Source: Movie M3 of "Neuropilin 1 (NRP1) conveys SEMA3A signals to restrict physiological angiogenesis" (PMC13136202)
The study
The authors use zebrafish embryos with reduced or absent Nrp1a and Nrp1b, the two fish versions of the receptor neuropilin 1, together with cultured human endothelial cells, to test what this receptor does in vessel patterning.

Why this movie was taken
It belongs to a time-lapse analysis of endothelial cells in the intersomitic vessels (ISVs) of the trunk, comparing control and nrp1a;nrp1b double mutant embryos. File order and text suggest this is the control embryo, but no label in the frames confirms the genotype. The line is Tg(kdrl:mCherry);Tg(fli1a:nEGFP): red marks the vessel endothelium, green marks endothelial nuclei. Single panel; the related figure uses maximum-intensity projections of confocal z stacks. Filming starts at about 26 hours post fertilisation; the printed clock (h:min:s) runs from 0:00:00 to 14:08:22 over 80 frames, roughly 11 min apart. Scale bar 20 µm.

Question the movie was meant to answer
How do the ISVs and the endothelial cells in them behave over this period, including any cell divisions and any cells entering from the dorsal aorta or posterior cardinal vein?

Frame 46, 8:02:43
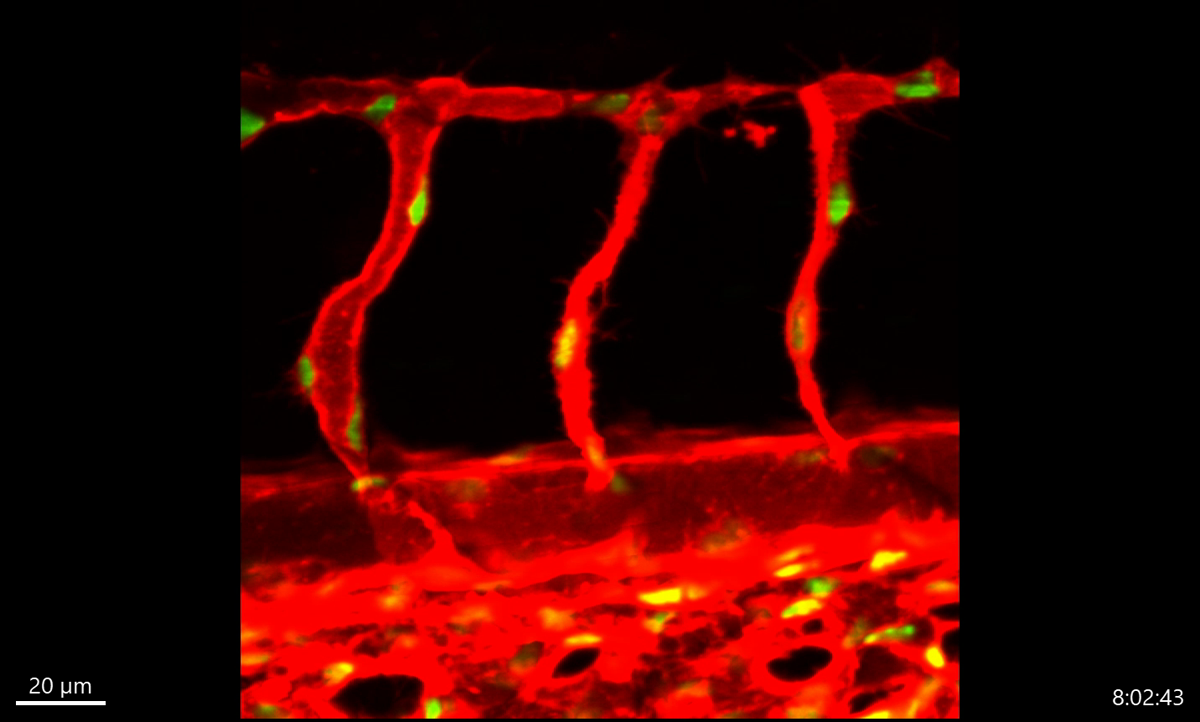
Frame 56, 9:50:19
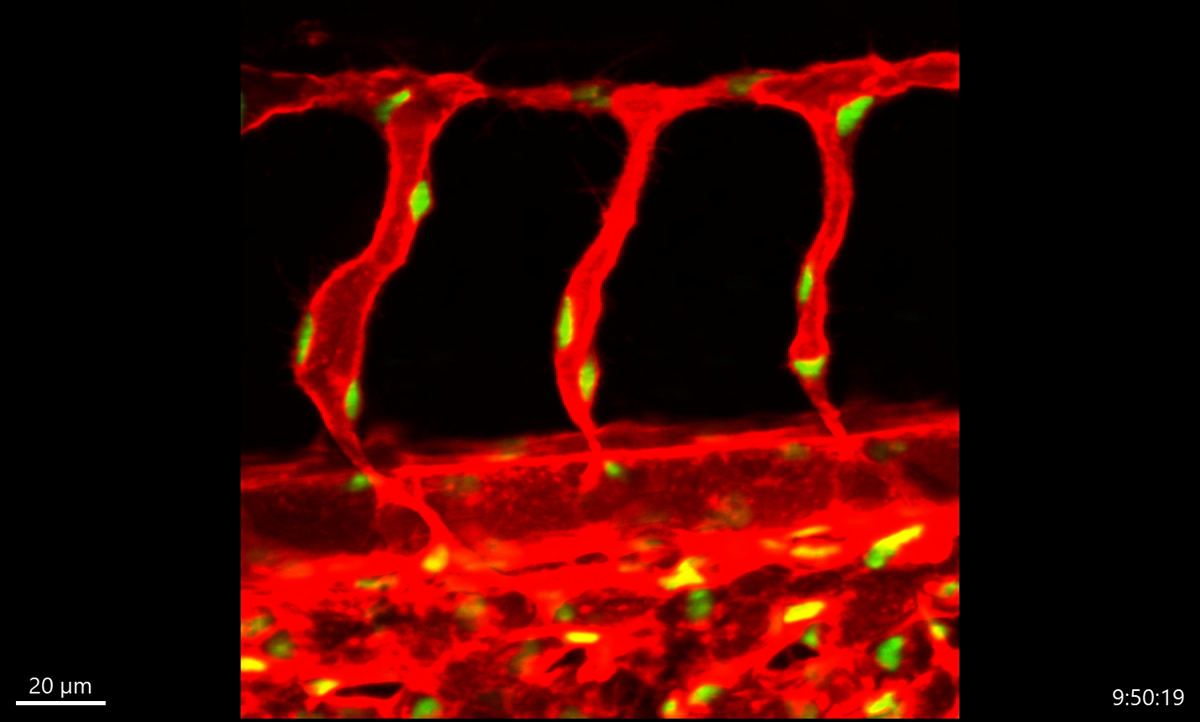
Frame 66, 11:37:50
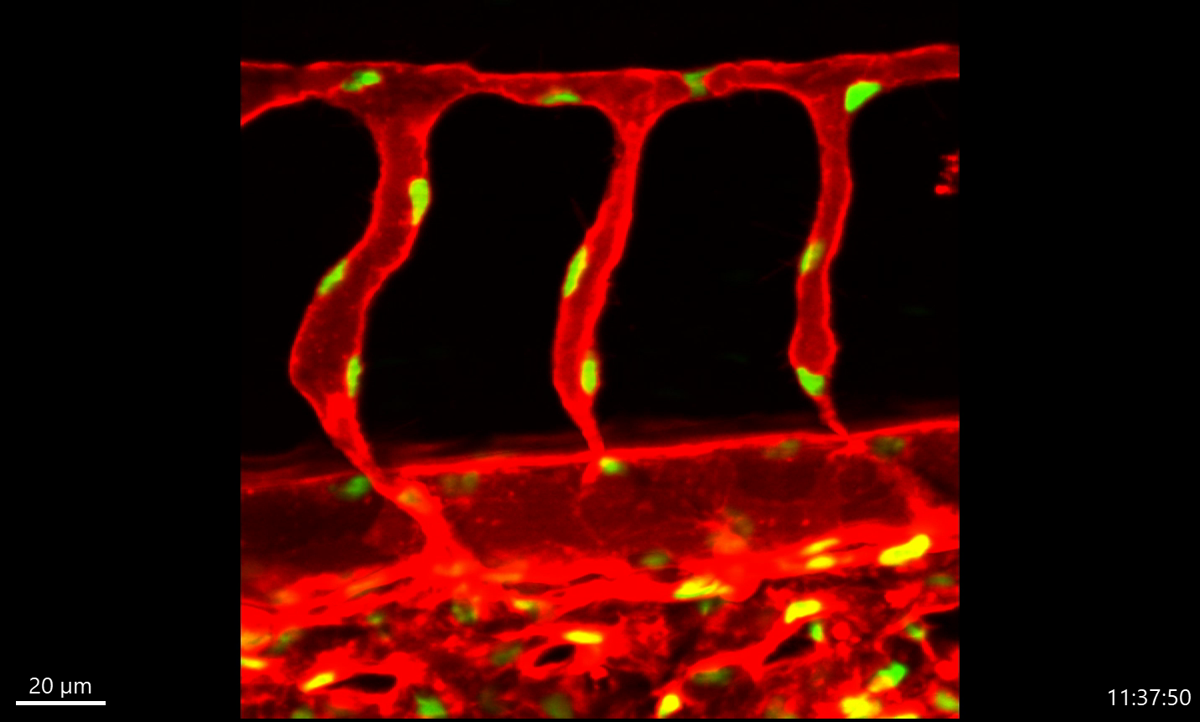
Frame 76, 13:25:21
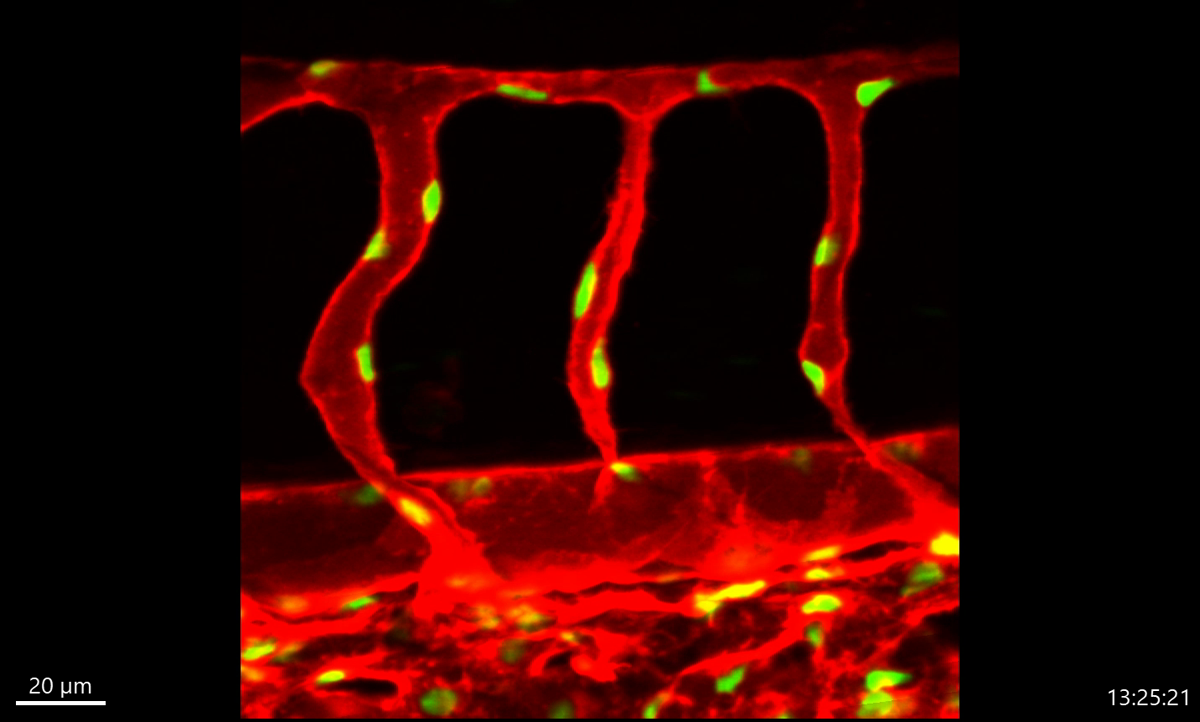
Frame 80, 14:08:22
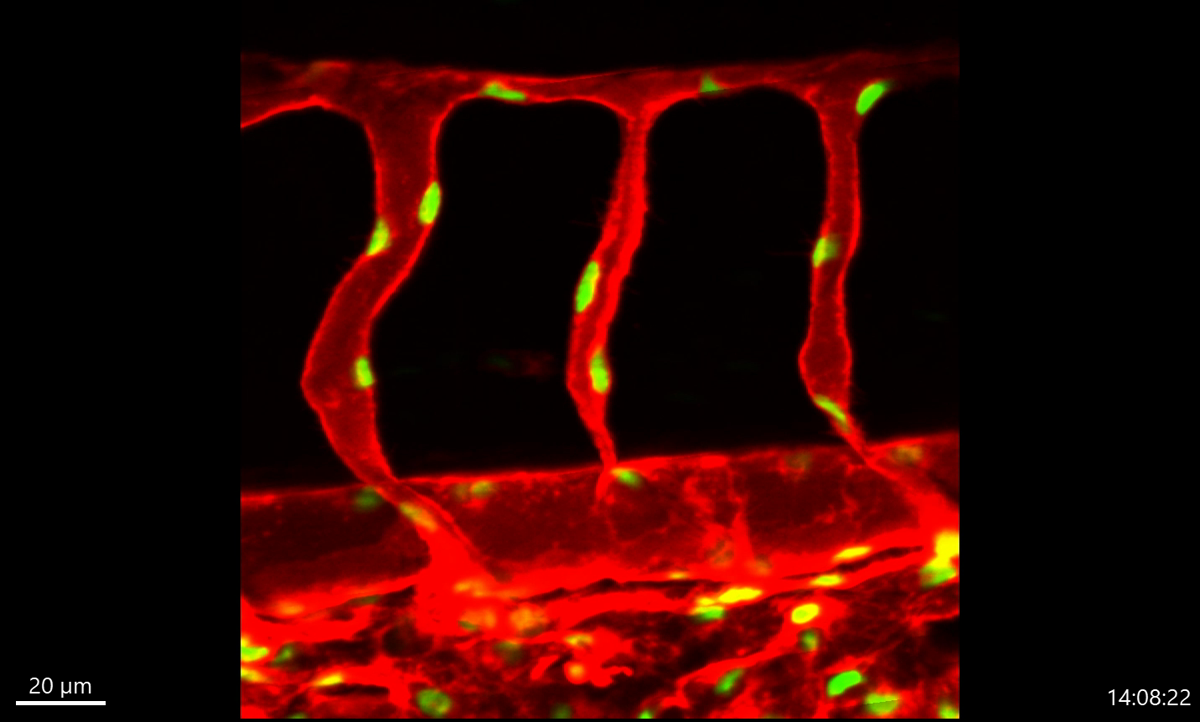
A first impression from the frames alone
A newborn endothelial cell's nucleus forms a flat-topped cup that seals a blind, ballooned lumen, then flattens after the venous process arrives. Seen: after the 8:02-8:56 division, the lower daughter's nucleus widens into a flat or concave cap across the whole stalk by about 9:39. The paler core swells into a bulb directly above it, while the foot below stays thread-like. From about 12:20, as the venous process joins the foot, the nucleus tilts to one side. By 14:08 it is a thin strip along the foot and the core tapers down past it. Inference: fluid pressure from the dorsal side may balloon a dead-ended lumen and press the nucleus flat. The cell may then act as a plug that yields once a ventral outlet exists. The background does not explain a mitotic daughter acting as a lumen gate timed to venous connection.

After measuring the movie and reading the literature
Cell nucleus sits at end of growing vessel hollow
In one growing fish blood vessel, the hollow stopped against a cell whose nucleus lay across the tube for nearly four hours and then moved to the side wall, much as earlier live imaging of these vessels has described.

What this movie cannot show comes first: pressure, tracer passage, junctions and apical identity are not imaged, and everything is a single projection. The one available test of the nucleus as a seal came out against it.

A hollowing vessel must get its cavity past the nuclei of very thin cells. In one of three control intersomitic vessels the pixels bear out the first reader's description. A stalk cell divides between frames 47 and 48. Above the lower daughter the vessel becomes hollow: core-to-edge membrane signal drops from 1.00 to about 0.5, and the bulb widens from 8-9 to about 12 µm. The daughter's nucleus turns across the stalk, with a flat or dished upper face, covering 0.62-0.75 of its projected width until frame 73. Later it tilts, moves to the side wall and thins. Of ten tracked stalk nuclei in this movie, only this one does so; in the first vessel the lumen tapers with nuclei beside it. It is not a general step.

The proposed gate is weakly supported. The venous filament reaches the foot at frames 59-60, over an hour before the tilt at frame 66. A bright membrane line across the bulb base persists at frames 74-77, after the nucleus has left the midline, so the barrier is membrane or cell body, with the nucleus at most a part. The last sideways step, at frame 74, falls in a field-wide change in which other vessels also alter. Paired edges appear in the venous branch at that frame too, so a link remains possible, from one event.

In the mutant movie M4 one nucleus lies between two cavities at frames 50-52, then along the wall by frame 56 as they join, its share of the width falling from about 0.7 to 0.31. No venous connection is seen there. It is one cell of another genotype, and an automatic count in that movie was not usable.

The source paper's opened passages, Fig. 2 and Fig. S3 count divisions, recruitment and nuclei and do not discuss this. Aydogan and colleagues already reported that plasma-inflated lumens in these stalk cells reach the nucleus, often fail to pass it, may shift it like a piston, and re-inflate after mitosis. Left over is one long-lived, well-resolved example. I rate it real but already known.

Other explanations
1. The nucleus is a gate released by venous connection (about 7%; 1 of 1 event).
FOR: the process thickens during the tilt, and paired edges appear at the same frame as the last shift (frame 74).
AGAINST: the filament arrived about 65-75 min before the tilt. The septum outlasts the nucleus at the midline at frames 74-77. The M4 cell makes a similar move with no venous connection seen at that site. Frame 74 is also a field-wide change.

2. A field-wide calibre, flow or movement change drove the final shift (about 25% for that step only; compatible with the main reading).
FOR: raised frame differences; ISV1/ISV2 cores change and recover.
AGAINST: the tilt began eight frames earlier.

3. Projection: the nucleus rotated around the stalk (about 10% for the whole; more for the final thinness).
FOR: one maximum projection, no z.
AGAINST: the lumen edge and septum coincide with the cap for about 20 frames.

4. Post-mitotic re-spreading alone (about 5%).
AGAINST: the cap lasts nearly 4 h; the sister nucleus is elongated along the stalk within about an hour.

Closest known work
PMC4610218, Aydogan 2015 (opened), the nearest. Same: in zebrafish segmental artery stalk cells a partial transcellular lumen extends up to the nucleus, inflated by plasma pressure; in many cases it does not penetrate the nuclear region (n=10); nuclei may impede invagination and shift "similar to a piston in a cylinder"; the lumen re-inflates after mitosis. Left as new: only a flat or dished nuclear outline held for nearly 4 h after division, in one cell, and an unproven timing against the venous sprout.

PMC6737902, Geudens 2019 (opened): lumenised three-way connections; few ISVs are lumenised throughout when the secondary sprout connects (3/12 future veins, 1/9 future arteries). No nuclear shape in the passages read.

PMC7603353, Kondrychyn 2020 (opened): haemodynamic force deforms the apical membrane; less heart contraction, less blebbing. No nuclear cap in the passages read.

PMC6294260, Weijts 2018 (opened): venous flow drives endothelial migration; no nuclear plug in the passages read.

PMC4401649, Lenard 2015 (opened): lumen collapse and unicellular tubes in pruning of another vessel.

Herwig 2011 and Lenard 2013 are cited through Aydogan, not read.

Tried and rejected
The first script failed on an import, rerun as a check. ISV1 lower-width dips at frames 60-63 and 72 were not used: a dim core can split the thresholded row. Midline foot widths of 100 px or more in a check are the aorta. Bulb widths at frames 68-69 include debris. The same automatic cap count in M4 flagged 10 of 13 tracks in at least one frame, but most are nuclei at the aortic foot, in oblique ectopic bridges or in unlumenised sprouts, where the box test does not measure a lumen cap; it gives no usable M4 rate, and only the one sequence followed by eye and measured is claimed. Searches on nuclear deformation or obstruction gave nothing closer than Aydogan 2015.

